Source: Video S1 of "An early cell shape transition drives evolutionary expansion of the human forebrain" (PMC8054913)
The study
The authors grow cerebral organoids from human, gorilla and chimpanzee pluripotent stem cells with closely matched protocols, and compare the early neural progenitor cells of the species before and around the start of neurogenesis.

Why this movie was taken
To follow living progenitor cells in whole organoids over several days. Left panel: a human organoid (shown in blue); right panel: a gorilla organoid (shown in magenta). The live-imaging figures use the H9 human and G1 gorilla lines; the caption of this movie does not name the lines. Both colours show the same label, GFP delivered by a Sendai virus to a sparse subset of cells, so unlabelled cells are not seen. No drug or genetic manipulation is described for it. SiMView adaptive light-sheet microscopy, one stack every 5 min, beginning on day 3 after neural induction. The printed clock is day:hours:minutes, from 00:00:00 to 02:14:10 (about 62 h). Scale bar 25 µm.

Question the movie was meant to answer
How do the shape, arrangement and behaviour of labelled progenitor cells change over time, if at all, and are the two species alike or different?

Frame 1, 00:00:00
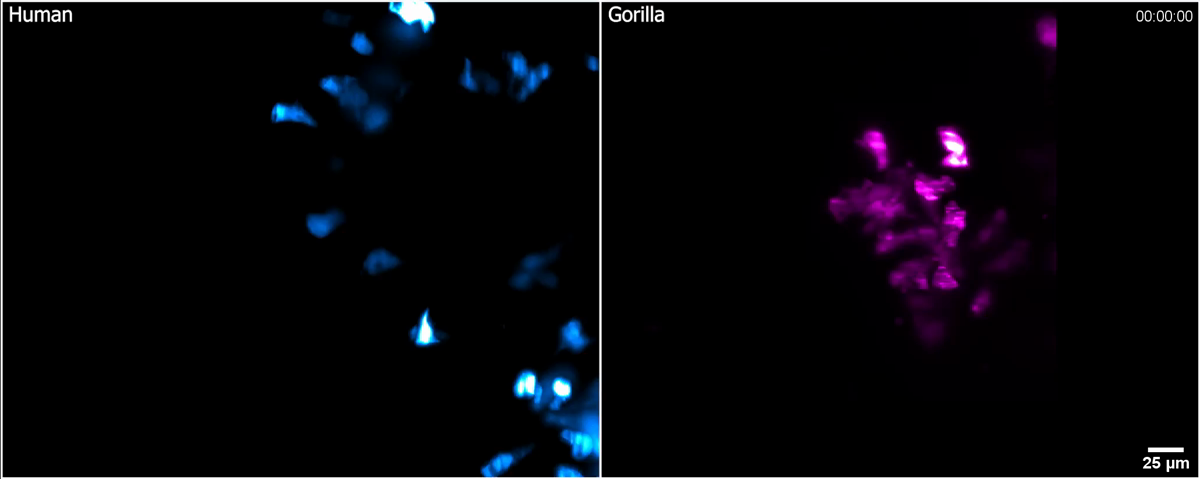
These are early neural progenitors in cerebral organoids, probably neuroepithelial cells at this stage. From work in other vertebrates, such cells form a pseudostratified sheet: each spans from an apical surface at a lumen to a basal surface, joined to its neighbours by apical junctions. Their nuclei move along this axis with the cell cycle and divide apically. Symmetric divisions enlarge the founder pool before the cells become thinner radial glia and start neurogenesis, so the timing of that change could affect how many neurons are eventually made. The movie tests whether human and gorilla progenitors differ in shape and behaviour over this window.

GFP fills only the sparse infected cells, so the dark areas may hold unlabelled tissue. At the start, the human cells are mostly separate and compact, about 20–30 µm long. Several are wedge-shaped, including one with a broad outer end tapering inward, as expected of polarised epithelial cells, though without a junction marker I cannot say which end is apical. The gorilla cells are packed in a cluster, some already elongated, with individual outlines hard to follow. That crowding may simply reflect where the virus infected, so neither it nor a single time point establishes a species difference.

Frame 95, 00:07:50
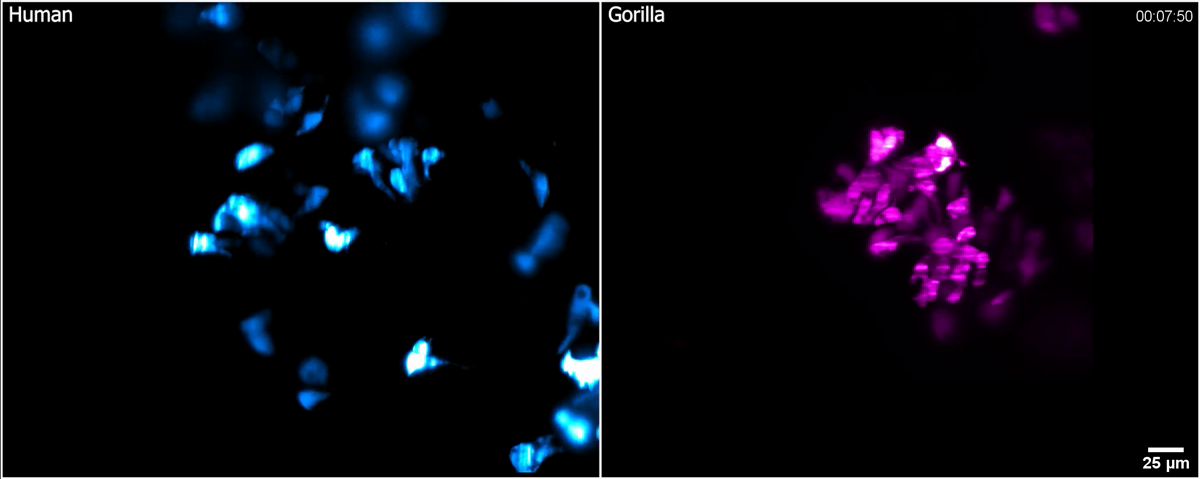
The human progenitors are remodelling their outlines within hours while being carried along together. Neighbours travel tens of micrometres around the organoid in a consistent order, so whole-tissue turning, perhaps with growth, explains this better than individual migration. Within that drift, one bright wedge loses its tall spire by 02:40, becomes compact, then keeps a fine lateral process.

One elongated cell at the outer edge of the upper left group probably divides. It keeps a thin outer process until about 05:00, draws it in, is a smooth ball at 05:20, is two-lobed by 05:30 and reads as two cells by 06:00. One of these has a broad outer end and a tapered inner one again by 07:10. Another rounded human cell becomes lobed and then two adjacent bodies by 07:50, but an earlier doublet looks single again by 04:00, so overlap remains possible there. The bright cell that appears inside the ring by 06:30 probably entered view or gained enough GFP to be seen.

The gorilla cluster largely holds its place, but many slender cells are now distinguishable, through increasing GFP or better focus. Both species still show short, varied cells, with no clear developmental difference yet.

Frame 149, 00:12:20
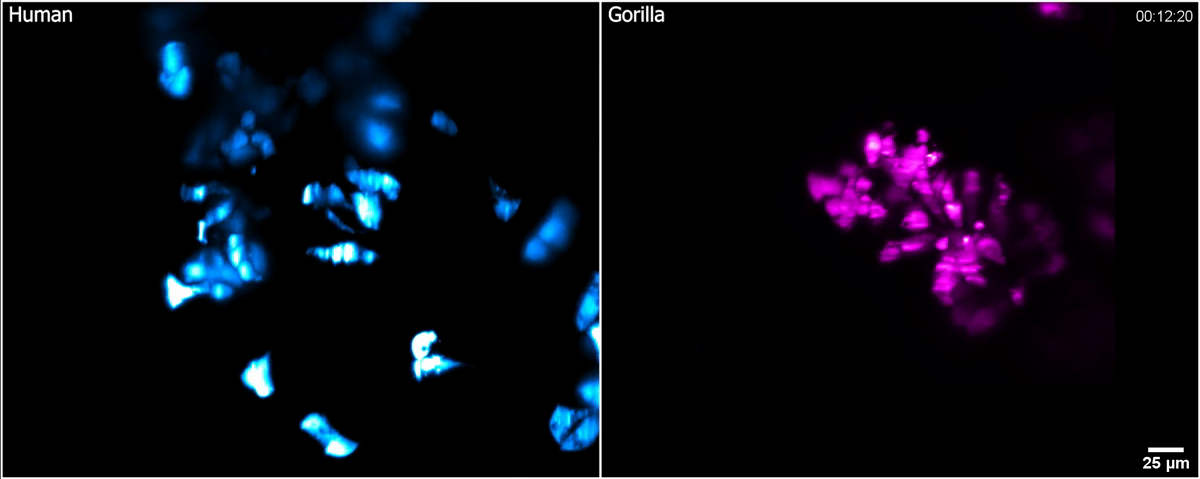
The human progenitors are dividing and then regaining an elongated epithelial shape. Above the upper left group, one tapered cell shortens into a smooth ball about 20 µm across at 08:00–08:10, becomes two touching, similar bodies at 08:20, and the two are apart by 08:30. Both lengthen over the next 90 minutes, meeting at one end in a V. Rounding, an equal split within ten minutes and immediate re-extension make division the best reading, stronger than a neighbour emerging from behind. Human neuroepithelial cells studied in slices and organoids likewise retract their long basal process at mitosis and both daughters regrow one (PMC5290330). The bright inner cell (or overlapping pair) also stretches from a compact, forked form into a spindle roughly 45 µm long. An outer wedge keeps its broad end facing outward, so its polarity persists.

The lower doublet I offered as a possible division now looks less certain, since its bodies repeatedly merge and separate.

Gorilla cells increasingly fan out around a shared centre, perhaps a rosette around an apical lumen. One very bright gorilla body resolves into two spots by 10:50, the outer one breaking into smaller pieces; this could be division, death or loss of focus. Elongated cells occur in both species, so no reliable difference is visible yet.

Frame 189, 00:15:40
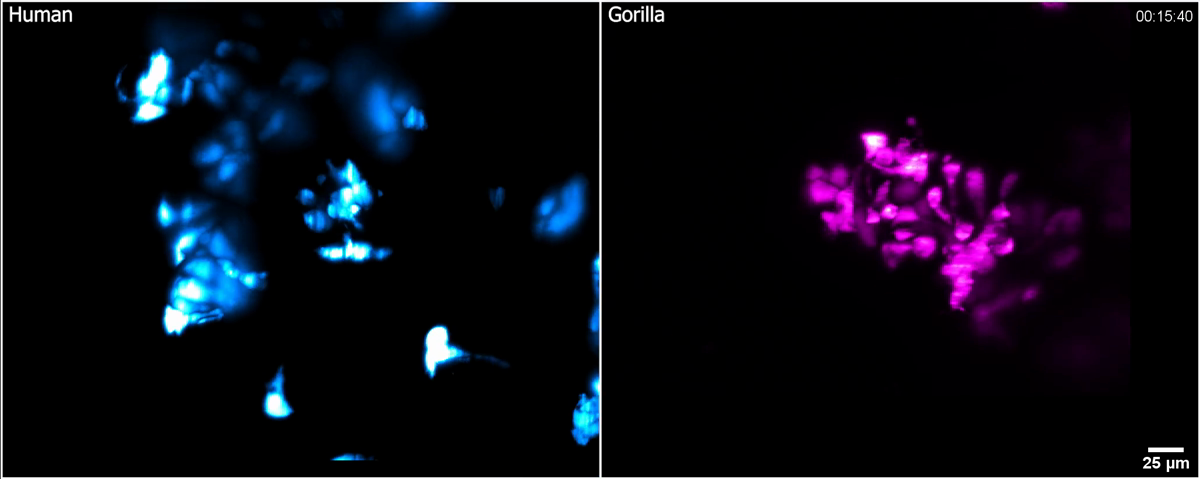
The human progenitors are concentrating their volume into a compact body and drawing the rest of the cell into a thin process, as pseudostratified cells do when the nucleus sits towards one end. The clearest case is the bright lower right body, the bright wedge of the first hours, which has shown a fine lateral process on and off since about 03:20. A hooked part and a tapering part, perhaps two overlapping cells, draw together by about 15:00, and by 15:40 the process reaches some 20–30 µm beyond them. The process is therefore long-lived while the body changes shape around it. A nearby wedge also becomes flask-shaped, its narrow tip pointing inward.

The upper left cell brightens and shows fine arching extensions from about 12:30, perhaps protrusions. The central group turns into a bright mass ringed by small rounded bodies, which could be fragments of a dying cell or several cells seen end-on; the spindle beside it persists.

Gorilla columns apparent at 13:00 give way to shorter, club-shaped bodies, some with narrow stalks, making the suggested rosette less obvious. Thin-necked cells occur in both species, so no consistent difference has emerged.

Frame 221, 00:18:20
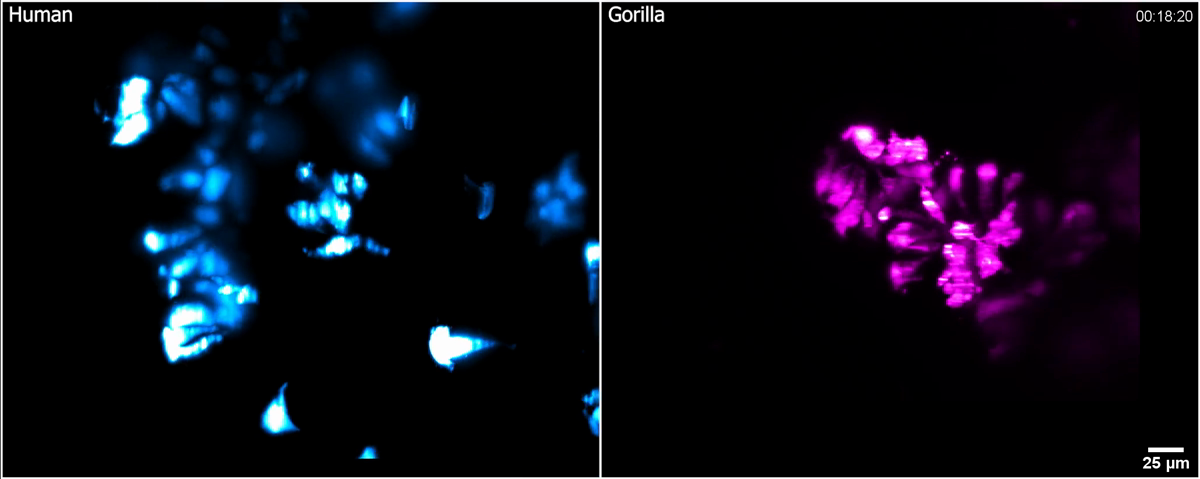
The human progenitors are shifting volume along their length while keeping their ends in place. The bright lower right cell keeps its compact body and thin process until about 17:20. By 18:00 the near part of the process has filled into a cone, while its tip reaches about as far as before. Nucleus and cytoplasm moving into an anchored process would explain this, as in interkinetic nuclear migration, though without a nuclear marker rotation of the cell remains possible. The left group now shows several cells lying side by side, inner ends converging, as in an epithelial sheet.

The rounded bodies around the central group persist for over two hours and resolve into lobes or club-shaped cells meeting at a common centre. This makes my fragmentation suggestion less likely.

Gorilla cells again read as columns radiating from a shared centre from about 16:40, strengthening the rosette interpretation, although no lumen is marked. Both species contain elongated, converging cells, so there is still no clear difference.

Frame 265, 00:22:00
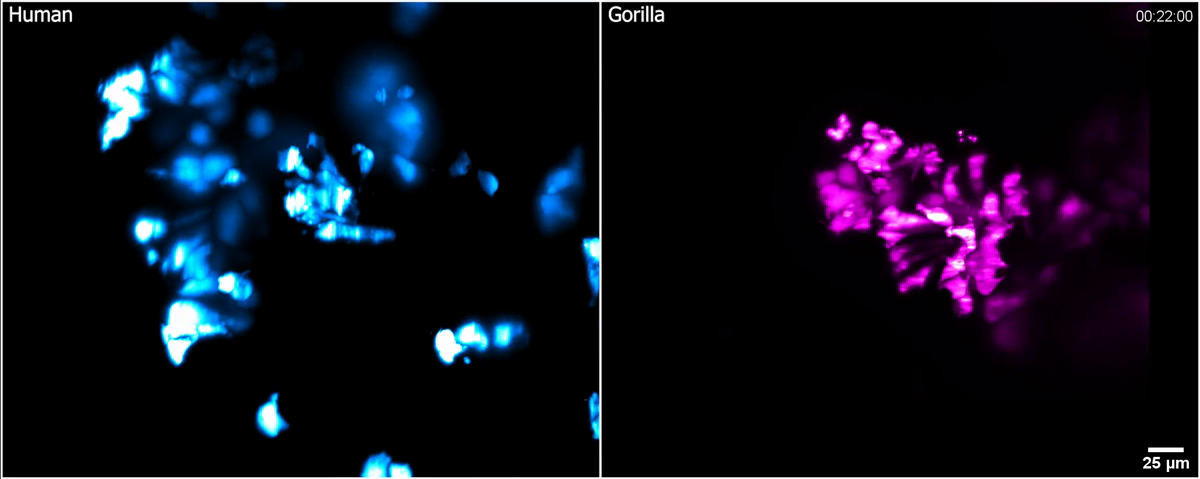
The human progenitors are cycling: cell bodies move along thin processes, round up and divide. At lower right, the cone filling the process breaks away from its bright compact neighbour at 18:30 and its volume moves on to where the process tip had been, its leading edge advancing about 25 µm between 17:30 and 18:50. It is a ball at 18:50–19:00 and two touching bodies by 19:10, which persist as a row beside the compact neighbour and lengthen. Two overlapping cells were therefore present, and one of them probably carried its nucleus along an anchored process and divided at the far end, as in interkinetic nuclear migration; no nuclear marker confirms it.

The isolated crescent-shaped cell right of the central group draws in its tapered end, is a ball by 21:10, an equal pair at 21:20 and two bodies about 20 µm apart at 22:00. Division is the best reading. The lower wedge's spire nearly vanishes by 21:20 but is back by 21:40. Central cells remain club-shaped on thin stalks.

Gorilla cells form clearer slender columns radiating from a shared centre, supporting a rosette. At the cluster's edge, one bright body breaks into small round pieces by 21:20, possibly cell death or blebbing. The gorilla columns look slimmer, but sampling and viewing angle could explain that.

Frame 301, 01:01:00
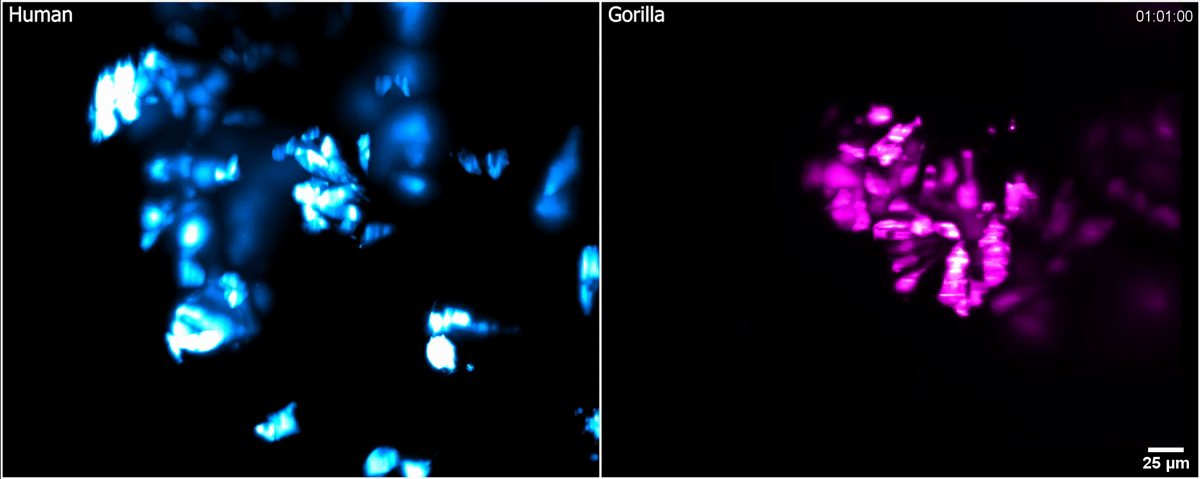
The human progenitors continue to round up and re-extend within the epithelium, though not every rounding is a simple division. The isolated lower wedge still has its spire at 22:00, draws it in and is a compact ball by 23:00. It stays so for about an hour, then grows a small knob at 01:00:10, and by 01:01:00 is a larger angular body carrying a smaller lobe. The dividing cells seen so far were balls for only 10–20 minutes and gave two similar bodies, so this slow, unequal outcome could be a division with a failing daughter, blebbing or an overlapping cell. The sisters right of the central group, one of which briefly fades, come back together as two tapered cells in a V and re-extend side by side.

The central club-shaped cells lengthen into a fan with thin inner ends converging, while the upper left cells form parallel columns. At lower right, the row of lobes gives way to a tapered cell with a fine tip beside a rounded one.

Gorilla columns still radiate around a shared centre, with a dark gap that could be a lumen. Both species show columns and rounder cells, so no firm difference has emerged.

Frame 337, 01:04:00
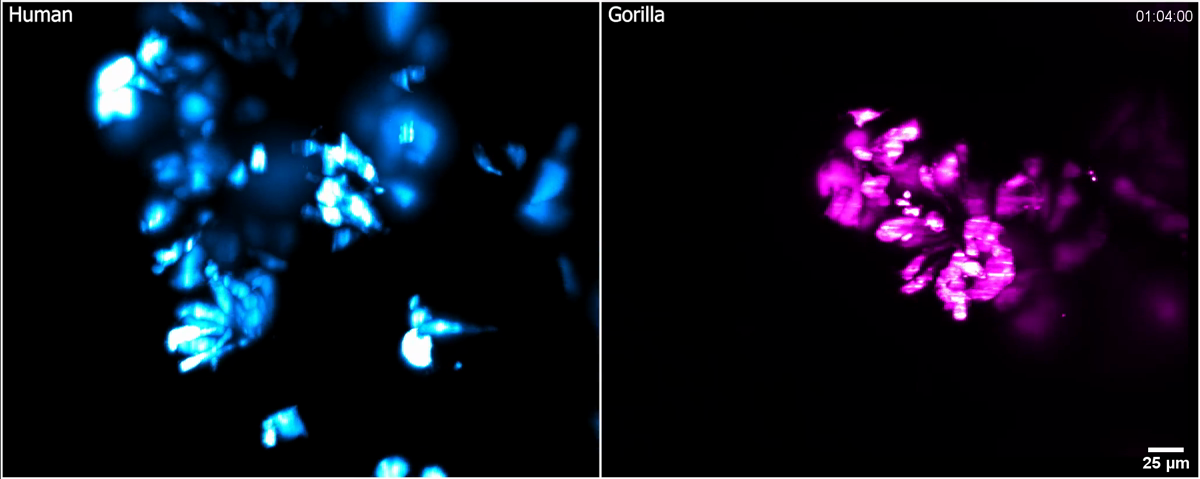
The human progenitors at lower left are now clearly organised as an epithelial fan. Their bright, merged mass separates from about 01:02:00 into slender cells, roughly 40 µm long by 01:03:00, lying side by side with their inner ends converging. Cells elongating along a shared axis would explain this, but the slow turning of the tissue could equally bring an existing fan into side view. The central group keeps its clustered cells and by 01:04:00 has a dark gap between them, possibly a lumen or unlabelled neighbours.

At lower right, the round cell stays compact throughout these three hours beside its tapered neighbour. That is long for mitosis, so its shape probably reflects a nucleus-filled body or an end-on view. The lower wedge remains a joined, lobed body, leaving its division unconfirmed.

In gorilla, a bright round body sits at the columns' inner ends around 01:02:00–01:02:30, where a dividing cell would be expected if that end is apical. By 01:04:00 the lower columns form a ring of shorter profiles, perhaps the rosette seen more end-on. Fans in both species still give no clear difference.

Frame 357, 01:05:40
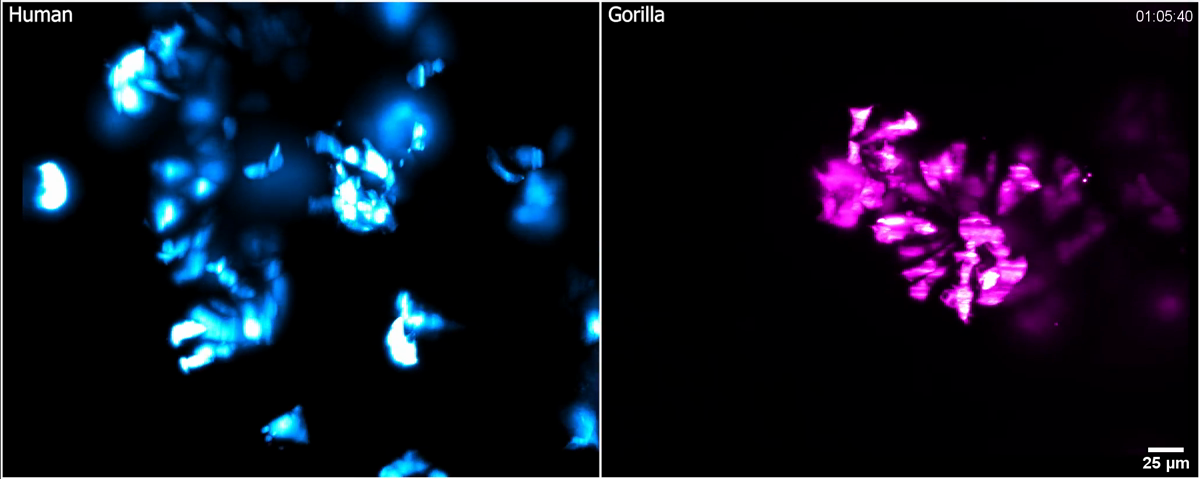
The isolated lower human wedge is regaining its epithelial shape after rounding while the smaller lobe beside it falls apart. The lobe breaks into several round pieces a few micrometres wide between about 01:05:00 and 01:05:40, and the larger body becomes triangular, with a point toward the tissue and a broad base outward. A failed daughter dying beside its sister would explain this, as would a bleb or an unrelated dying cell; no second healthy cell emerges. At lower right, the round cell finally lengthens into a crescent while its neighbour's fine tip shortens or leaves focus.

A very bright cell enters from the left and is carried inward as cells on the opposite side also move inward. Tissue shrinkage could contribute, but turning or a change in depth remains possible. The lower left fan now reads as shorter, blockier profiles, so its slender outlines probably depended partly on viewing angle.

In gorilla, the ring of short profiles opens by 01:05:40 into radiating columns separated by gaps, strengthening the rosette reading. Some upper-edge cells flare outward from narrow stalks. The small bright bodies in the cluster have largely gone, through clearance or loss of focus. Tapered cells in both species still allow no firm contrast.

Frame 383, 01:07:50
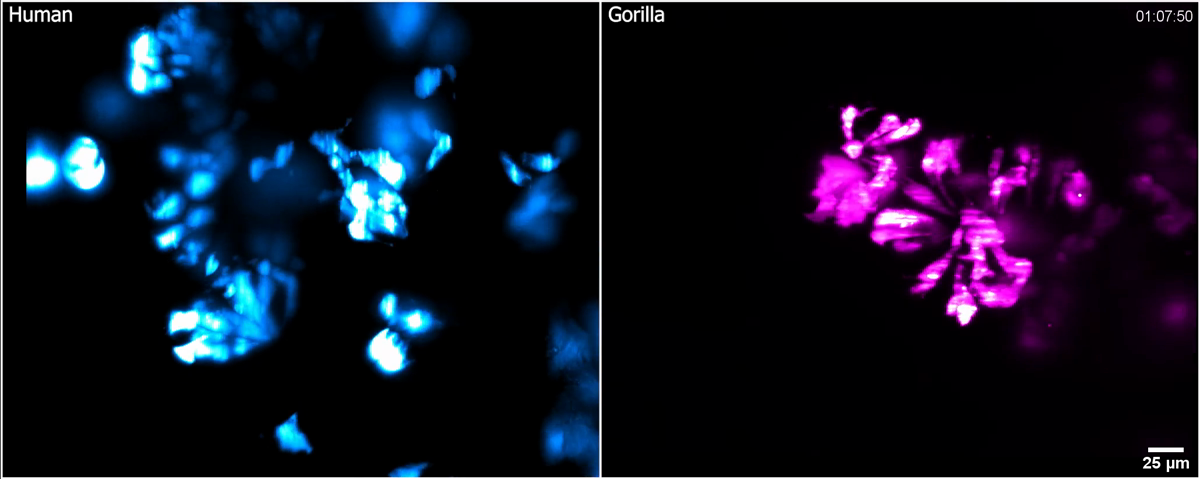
The gorilla progenitors now read as a rosette of tall, bottle-shaped cells. Several columns, roughly 40–50 µm long by 01:07:50, carry a swollen outer end on a narrow stalk, and the stalks converge on a shared centre. This is the shape expected if the nucleus and most cytoplasm sit away from a thin apical process, though no marker confirms which end is apical.

Human cells also show this plan: slender profiles reappear in the lower left fan, and the central group extends two arms. At lower right, the crescent shortens into a ball from about 01:07:00, perhaps mitotic rounding, but this cell stayed round for hours before.

The "very bright cell" I described entering from the left looks two-lobed from 01:06:20 and stays so for 90 minutes, with a second body following. It is probably two or more cells, rather than one completing division. Gorilla stalks look more distinct, but the human fans keep this from being a firm species difference.

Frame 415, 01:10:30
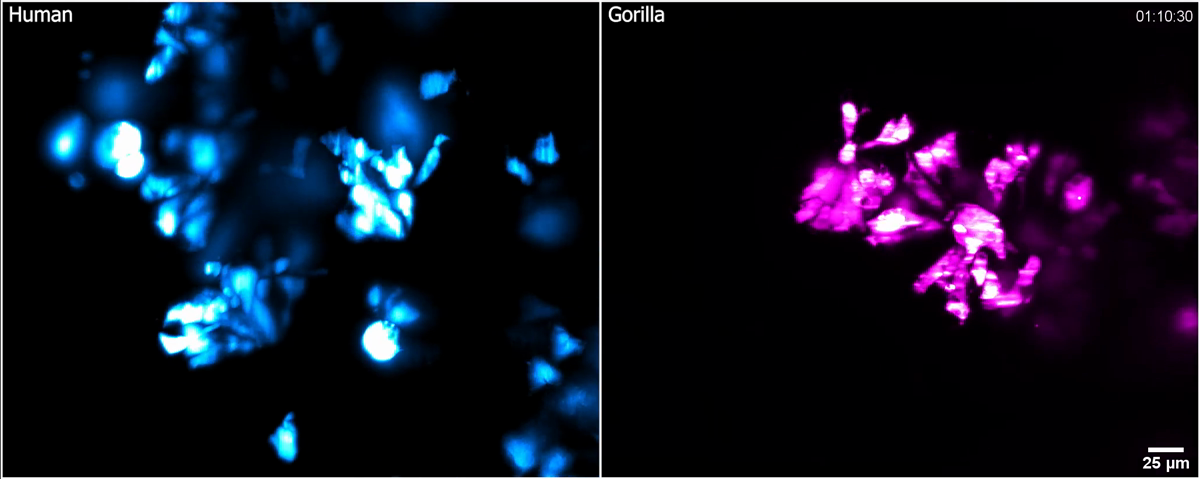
The bright round bodies at the human organoid's left edge look less like epithelial progenitors than cells outside the sheet, perhaps extruded or dying. As they continue inward, the second body stands clear of the tissue, and from 01:09:10 several small round bodies surround it, some dispersing by 01:10:30. Fragmentation or blebbing would explain this, though separate cells brought into view remain possible. The leading body alternates between a smooth oval and two lobes, again arguing against a completed division.

Elsewhere, human progenitors keep changing shape within the epithelium. The isolated lower wedge narrows into a flask with a slender point toward the tissue, consistent with continued re-extension. The lower right ball stays round for over three hours, making simple mitotic rounding unlikely. The central mass opens into several short, tapered cells.

In gorilla, an upper-edge cell keeps a bulb on a thin stalk, while the lower columns become shorter and blockier by 01:10:30. That could be nuclear movement, rounding or tilt, so slender stalks are not yet a stable species difference.

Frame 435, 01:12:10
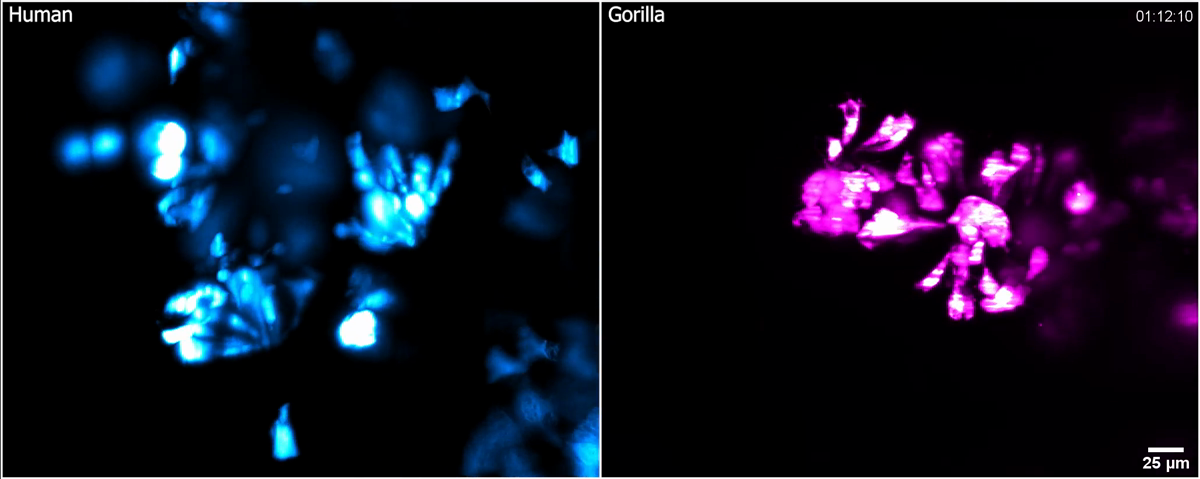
The central human progenitors are lining up as an epithelial fan again. Their short, tapered bodies open into several finger-like arms about 30 µm long by 01:12:10, their ends converging on a bright base with rounded bodies in it. Cells re-extending together would explain this, but the steady drift of the group suggests tissue turning also contributes. The lower right ball becomes angular from about 01:12:00, while the isolated lower wedge keeps its spire and broadens at its base.

At the human left edge, the trailing body probably divides. It is an oval until about 01:11:00, a bright ball at 01:11:20, stretched at 01:11:30, pinched at 01:11:40 and two similar bodies, about 20 µm apart, from 01:11:50. Rounding followed by an equal split matches the divisions seen earlier, though this body is out of focus. It was therefore probably a living cell, which weakens my fragmentation reading for it.

In gorilla, the blocky lower cells again resolve into narrow columns radiating from the shared centre, so their shortening was temporary or due to tilt. Another cell tapers toward that centre. Fans in both species still prevent a firm contrast.

